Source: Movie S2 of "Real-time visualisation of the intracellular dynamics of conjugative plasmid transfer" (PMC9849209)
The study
The authors use live-cell microscopy to follow transfer of the F plasmid by conjugation between E. coli K12 cells, and the production of plasmid-encoded proteins in cells that receive it (transconjugants).

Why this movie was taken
It covers proteins from the maintenance region (SopB, plasmid partition) and the transfer region (TraM, relaxosome; TraC, secretion system ATPase; TraS and TraT, exclusion of further transfer). Five panels, left to right, labelled SopB-, TraM-, TraC-, TraS- and TraT-sfGFP, each a separate mating. Donors carry an F plasmid with the named protein fused to sfGFP (green) and have no mCherry. Recipients make mCh-ParB (red), diffuse before transfer; the plasmid carries parS, so a red focus marks a transconjugant whose plasmid has been converted from single- to double-stranded DNA. Merge of phase contrast, mCherry and sfGFP; microfluidic chamber, M9-casamino acids, 37 °C. 20 frames; printed clock 0 to 95 min, about 5 min apart. The event defining 0 min is not stated. Scale bar length not given here.

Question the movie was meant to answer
Does green signal change in red cells, and when relative to any red focus, in each panel?

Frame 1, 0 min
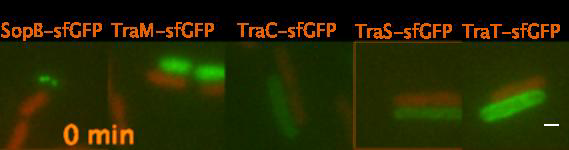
Each mating pairs an F-carrying E. coli donor with a plasmid-free recipient. From other work, F builds a type IV secretion system and pilus, relaxase nicks the plasmid at oriT, and a single strand is passed into the recipient, where host enzymes synthesise its complement. Only then can ParB load on double-stranded parS, so the recipient's mCh-ParB should gather from a diffuse pool into a focus. The sfGFP fusions ask when the new host begins making each plasmid protein relative to that conversion, because most F promoters are expected to need duplex DNA.

At 0 min the recipients appear not yet converted: mCh-ParB fills their cytoplasm without a clear focus, and none shows distinct sfGFP of its own. This does not exclude single-stranded plasmid already inside. The donors show established expression. SopB gathers into a few foci, as expected of a partition protein bound to plasmid copies; TraM is abundant through the cell body; TraC and TraS are dimmer; TraT is stronger along the cell edge, fitting its known outer-membrane location. In four panels a recipient lies alongside a donor, and in the SopB panel one lies close by, so contact is plausible, though pili and DNA passage are invisible here. Glow from bright TraM and TraT donors could mimic weak early expression in their neighbours.

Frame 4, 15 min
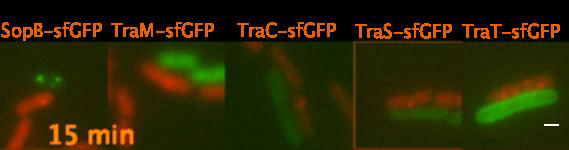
In all five matings a recipient next to the donor now appears to carry double-stranded F DNA, because mCh-ParB has begun to collect at parS. Local concentrations appear by 10 min in the SopB, TraM and TraT recipients, faintly in TraC, and by 15 min in TraS. The SopB focus sits toward the end nearest the donor. The TraT recipient looks spotty, possibly from several ParB-bound copies in both cell halves; the TraC and TraS recipients each show one main focus. The TraM focus blurs at 15 min as that field softens.

No recipient yet shows clear sfGFP of its own. Conversion therefore precedes detectable fusion protein so far, as expected if transcription needs duplex DNA; translation and sfGFP maturation would add further delay. Diffuse mCherry also rises in recipients without foci, so overall brightness does not report transfer.

The cells keep growing. In both the TraS and TraC matings the recipient pinches in two between 5 and 10 min, and only one of the two sisters then gains a ParB focus. The focus-free sister shares the same surroundings, so it can serve as a built-in comparison for new protein. The donor's SopB foci spread into two groups, probably plasmid copies being partitioned.

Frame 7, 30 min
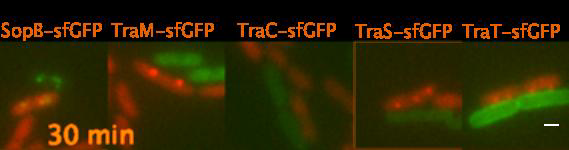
The SopB recipient has begun making plasmid-encoded protein, the first clear expression in any mating. SopB-sfGFP emerges at 25 min and strengthens by 30 min, about 15 min after that cell's first ParB focus. It concentrates at two sites overlapping the ParB foci, as expected if new SopB binds its centromere, sopC, on the same duplex plasmids that carry parS. An incoming plasmid finds no SopA repressor, so its sop promoter may start out unrestrained; that is a guess.

In the TraM recipient, two nearby foci at 20 min become two bright, well-separated ones by 30 min, probably a replicated plasmid whose copies have moved apart; defocus hides the step at 25 min. The TraS recipient also resolves several foci. Neither has distinct sfGFP of its own. Slight warming of the TraC and TraT recipients is too weak to call, especially beside the bright TraT donor. In that mating both partners are dividing: the donor constricts, and a gap opens near midcell in the recipient with ParB concentrations on both sides, so both daughters should inherit duplex plasmid.

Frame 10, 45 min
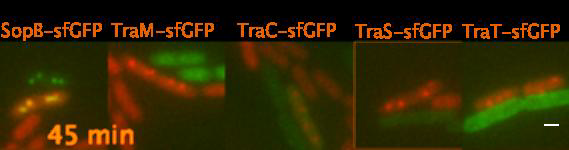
The TraC recipient now appears to make a transfer-region protein: TraC-sfGFP is slight at 40 min and distinct by 45 min, about 30-35 min after the first faint ParB signal. The recipient looks at least as bright as its dim donor while other recipients nearby remain without it, so donor glow is an unlikely source. A few brighter spots may be TraC recruited to membrane secretion complexes, but they are too faint to confirm. SopB's shorter lag fits maintenance genes being expressed before *tra* genes, although each lag comes from one cell and depends on fusion brightness.

In the SopB recipient, fusion protein keeps accumulating on plasmids, now in two groups toward opposite cell halves. The TraM recipient goes from two ParB foci to three at 35 min and about four spaced along the cell by 45 min, consistent with plasmid replication and partition. It still shows no distinct TraM, nor does the TraS recipient show TraS. TraT remains uncertain beside its bright donor.

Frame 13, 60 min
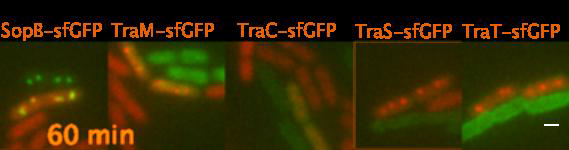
The TraM recipient begins making TraM as it divides. A gap opens near midcell at 50 min and the daughters separate by 55 min, each carrying ParB foci, so both inherited duplex plasmid. A trace of TraM-sfGFP is present at 50 min, about 40 min after the first focus, and is distinct in both daughters by 60 min. Neighbouring recipients without foci stay free of it, which argues against donor glow. The signal fills the cells, suggesting a largely soluble pool beyond whatever TraM sits at oriT.

The exclusion proteins start to appear too. TraT rises in the daughter pair's cell farther along the donor, even on its side facing away, from about 50-55 min and clearly by 60 min, while glow on the donor's empty side does not rise. TraS shows at most a trace at 60 min, as its transconjugant separates into two focus-bearing daughters. Both proteins are expected to delay repeat mating (PMC11733297).

TraC now exceeds its donors, then holds steady from 50-55 min; its recipient divides, and its smooth distribution weakens the earlier guess of membrane complexes. SopB plasmids resolve into about four foci by 50 min, then spread toward opposite cell ends as SopB gains relative to ParB, consistent with active partition.

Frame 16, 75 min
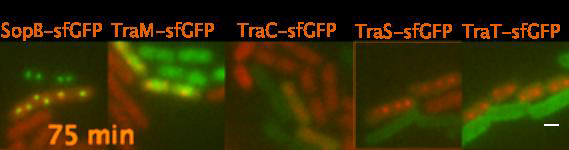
The TraM transconjugants now switch strongly into plasmid expression. TraM-sfGFP climbs in both daughters at every step from 60 min, and in the daughter nearest the donors it passes them by 75 min, at about 1.2 times their mean. Focus-free recipients nearby stay without it, so this is new synthesis. From other work, TraY stimulates the traM promoter and TraM represses it; a rise before repression takes hold would fit, but is a guess. That daughter narrows at midcell, with TraM in both halves, so it is probably dividing.

TraS is now detectable. From 65 min the focus-bearing TraS cells are brighter than the focus-free sister lineage, although the brighter daughter farther from the donors gets no more donor glow and carries similar mCherry. The level stays well below the donors'. TraT keeps climbing, more in one daughter lineage than the other, and both lineages divide, giving four focus-bearing cells by 75 min. In F, one promoter drives about 35 tra genes (PMC7303359), with traS and traT near the end (PMC11733297), so distance may help explain why both follow TraC.

TraC holds a plateau above its dim donors, suggesting synthesis roughly balances dilution by growth. The SopB recipient goes from about four foci to six by 70 min, spaced along the cell at 75 min.

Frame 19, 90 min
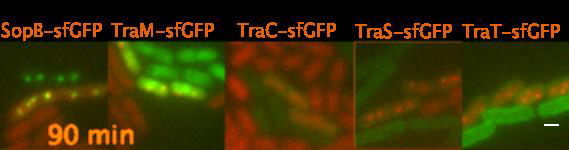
The TraM transconjugant nearest the donors overshoots its new hosts' usual level. Its two halves, now clearly separating, go from about 1.3 times the donors' mean TraM-sfGFP at 80 min to 1.6 times at 90 min. They are also brighter than the donors were at 0 min, so dimming of the donors cannot explain it, and focus-free cells with similar mCherry show almost no signal. The last step is smaller than those before, but one interval cannot show repression taking hold. Synthesis running ahead of repressor build-up would fit the burst; the promoter explanation is a guess. The sister lineage gains less, so expression varies even between descendants of one recipient.

TraT is now plain in all the visible transconjugants, including on sides facing away from the donors, and remains after a second donor leaves. It spreads evenly out to the cell edges instead of peaking along the cell axis as TraM does, fitting new protein in the outer membrane.

TraS stays modestly above the focus-free lineage; a transconjugant in its farther lineage divides again. The faint TraS-positive cells arriving nearby look like donors, lacking mCh-ParB. TraC holds steady above its dim donors. SopB still occupies about six plasmid foci, shifting within the elongated recipient without clear further multiplication.

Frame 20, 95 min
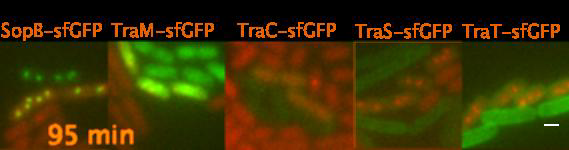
The TraM transconjugant nearest the donors has finished separating into two daughters, each holding TraM-sfGFP well above donor level. Their mean rises again by about a tenth from 90 min, to about 1.8 times the donors', with the brightest parts reaching the display ceiling. The burst has therefore not visibly levelled off, and autorepression has no clear signature yet. TraT still spreads to the edges of the transconjugants, including those facing away from the donors, and both lineages remain at their highest level so far.

SopB stays on about six or seven plasmid foci, most of them crowded into one half of the elongated cell, with no sure gain in number. TraS remains slightly brighter in focus-bearing cells than in the focus-free lineage, as more donors and recipients crowd in.

In the TraC mating, the transconjugants shift as the crowded cells grow, and their signal stays above the dim donors. A neighbouring recipient lying against them shows a compact mCh-ParB focus, possibly a newly converted plasmid. Its donor could even be a transconjugant, but one frame cannot establish either.

Across these single matings, ParB foci precede every detected protein: SopB at 25 min, TraC at 40-45, TraM at 50-60, TraT at about 50-60 and, weakly, TraS at 60-65.

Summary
An F-carrying donor passes single-stranded plasmid DNA to a touching recipient, which copies it to duplex, binds ParB at parS, and then makes plasmid proteins. Transfer and strand synthesis themselves are not visible. Recipients held diffuse mCh-ParB at 0 min, then gathered it locally by 10 min (SopB, TraM, TraT, faintly TraC) or 15 min (TraS). SopB appeared at 25 min on the ParB foci, as expected of a centromere-binding partition protein. The number of plasmid foci rose from about two to six or seven along a lengthening cell, consistent with replication and partition. TraC became distinct near 45 min and from 50-55 min held a plateau above its donors. The TraM recipient separated into plasmid-bearing daughters by 55 min; TraM then filled the cells, passed donor level in one lineage by 75 min and was still rising at 95 min. TraT rose from about 50-60 min and reached the cell edges, fitting its known outer-membrane location. TraS rose weakly from 60-65 min in focus-bearing cells only. Donors and transconjugants went on growing, and the TraM, TraC, TraS and TraT transconjugants all divided.

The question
SfGFP rises in focus-bearing recipients in all five panels, always after the first ParB focus. It rises clearly for SopB, TraM, TraC and TraT, and weakly for TraS. SopB follows the first ParB signal by about 15 min (10, then 25-30 min), TraC by 30-35 min (10, then 40-45), TraM by 40-50 min (10, then a trace at 50 and distinct at 60), TraT by 40-50 min (10, then 50-60) and TraS by 45-50 min (15, then 60-65). TraT beside its bright donor was judged on the side facing away, where signal tripled while glow on the donor's empty side stayed flat. TraS was judged against a focus-free sister lineage with similar mCherry, which it exceeded from 60-65 min on. Expression after duplex conversion is supported. SopB before the tra proteins is likely; ranking the tra proteins is not safe, because each lag comes from one mating, sampled every 5 min, with fusions of unequal brightness and unmeasured sfGFP maturation delay.

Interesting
TraM overshoot: one transconjugant lineage goes from 1.2 times donor TraM at 75 min to 1.8 times at 95 min, above even the donors' level at 0 min, while its sister gains less. This could reflect synthesis before autorepression is established, or extra plasmid copies. I am confident of the overshoot and unsure of the cause; no plateau is reached. Quantify sfGFP per plasmid focus for longer, and repeat with TraM unable to repress its promoter.

Staggered tra proteins: TraC appears before TraT and TraS, although one promoter drives about 35 F-like tra genes (PMC7303359) and traS and traT lie near the end (PMC11733297). Polymerase travel could contribute, but TraS is dim and each lag is one cell. Put the same reporter at several operon positions and time many transconjugants. The gap before TraS and TraT also leaves a window for repeat transfer, testable with a second marked donor.

Delayed division: the SopB recipient grows to more than twice its starting length without a clear septum and holds six or seven foci, most in one half, whereas the other four transconjugants divided. Since it is longer, its foci are not obviously denser than the four in the visible donor. Incoming single-stranded DNA can trigger SOS in recipients, and F-type plasmids carry PsiB, which dampens it (PMC8406263); fused SopB might instead disturb the cell. Confidence is low, since a dim stretch near its middle by 95 min could be a septum. Compare membrane-stained cells carrying an SOS reporter, with tagged and untagged SopB.

